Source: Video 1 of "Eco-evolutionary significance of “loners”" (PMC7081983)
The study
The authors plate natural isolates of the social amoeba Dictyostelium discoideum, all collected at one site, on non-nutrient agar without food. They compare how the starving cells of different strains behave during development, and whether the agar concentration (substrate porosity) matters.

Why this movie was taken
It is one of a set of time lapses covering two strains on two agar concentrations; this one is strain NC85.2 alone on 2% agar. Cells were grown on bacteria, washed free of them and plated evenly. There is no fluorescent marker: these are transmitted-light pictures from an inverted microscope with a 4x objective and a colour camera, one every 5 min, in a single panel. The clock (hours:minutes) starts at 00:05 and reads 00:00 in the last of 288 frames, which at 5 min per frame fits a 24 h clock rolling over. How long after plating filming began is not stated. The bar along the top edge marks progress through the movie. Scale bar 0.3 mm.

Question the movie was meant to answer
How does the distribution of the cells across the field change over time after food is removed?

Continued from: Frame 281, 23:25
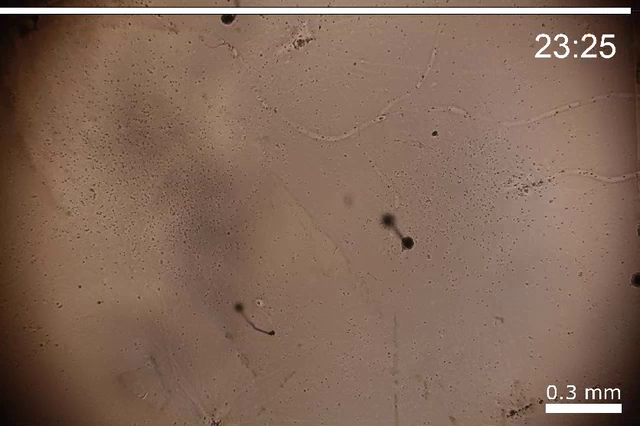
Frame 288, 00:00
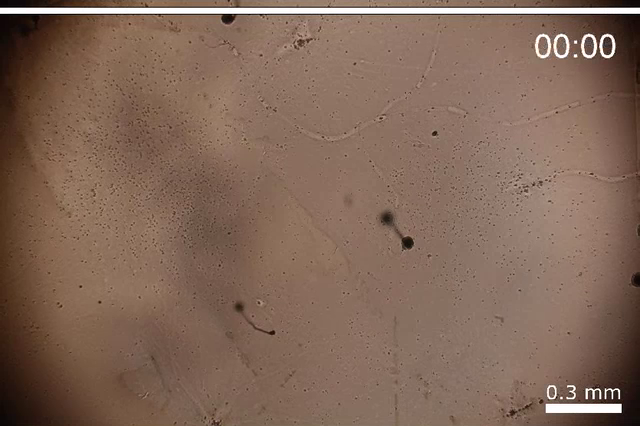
The NC85.2 population ends the movie divided between cells raised in fruiting bodies and cells left starving on the agar. The larger culminant's head moves only about 0.01 mm farther from its fixed base in 35 minutes, well below its earlier 0.04-0.05 mm/h. Stalk building is probably nearing its end, although movement toward the viewer would be hidden. The small fruiting body does not measurably move, which fits a finished stalk.

Single cells beside the right-hand slug's origin keep changing neighbours without forming streams or clumps, and the clump there persists as a frayed row. Several cells remain within the slug trails, so confinement by collapsed sheath still fits.

Over 24 hours, the distribution went from clumps to an even layer, to streams and mounds, then to displaced fruiting bodies above scattered, uneven patches of loners. Whether those loners remain viable, and could regrow if food returned, cannot be seen here.

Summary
Starved NC85.2 amoebae pass from solitary crawling to collective development, but not all of them join. Early clumps disperse into a nearly even single-cell layer by about 02:35, and the layer stays outwardly quiet until 08:45, when cells near the upper-left margin first line up. From 09:05, branching streams form toward several centres, clear by 10:30. This fits relayed cAMP and cell-cell adhesion, as in laboratory strains, though neither is visible here, and one frame per 5 minutes is too coarse to show cAMP waves. Streams drain into mounds, mostly by 13:30, and fingers and slugs follow from 14:00. Slugs crawl at roughly 0.4-0.85 mm/h, the body following the path its tip takes, and carry collected cells away from where they aggregated. Two bodies that stay in view then culminate: the smaller shows a stalk by 19:05; the larger, from about 22:15, lifts a head but leaves an equally large base. In laboratory strains, stalk cells die while spores survive. Meanwhile, cells left by broken streams and scattered loners remain on the agar, most of them crawling singly and none regrouping through 00:00. In another study, up to 15% of cells stayed out of aggregates under realistic starvation (PMC4184345).

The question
The distribution goes from clumps (00:05) to an even layer (02:35-08:45), then to separate stream territories (10:30) and mounds. By 15:40 most visible biomass appears to be in slugs, with sparse dots and two denser patches of cells outside them. By 20:05 and 00:00, fruiting bodies stand away from the aggregation sites, while the patch left by the right-hand stream has spread out. The movie answers the question clearly for the sequence and its timing on the clock, though video compression blurs the exact pace at which streams spread before 12:35. It answers only partly for quantity: most cells cannot be counted before aggregation, slugs enter and leave the field, and the time from plating to filming is unknown. One movie cannot show the effect of agar concentration.

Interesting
1. Leftover cells are unevenly placed: roughly 900-1,400 per mm² at middle-left, but about 120-240 between the right-hand and lower-right territories. Loner density may depend on where aggregation signals reach and when. The pattern is clear; the cause is a guess. Imaging a cAMP reporter while counting loners against distance from centres would test it.

2. Cells in broken streams clump, then separate at 16:10-16:30 and spread without regrouping, while the clump at the nearby slug's origin stays together. Recruitment may be reversible, with adhesion lost once the aggregate's signal goes. The separation is fairly certain; the mechanism is not. Tracking labelled cells, adding cAMP pulses and refeeding would show whether they can still respond, and whether they are viable.

3. One slug's tip stalls at another's trail, then turns sharply by 17:05. Trail sheath may act as a barrier or cue, but this is one event and could be chance. Filming many crossings, over fresh trails and matched bare agar, would test it.

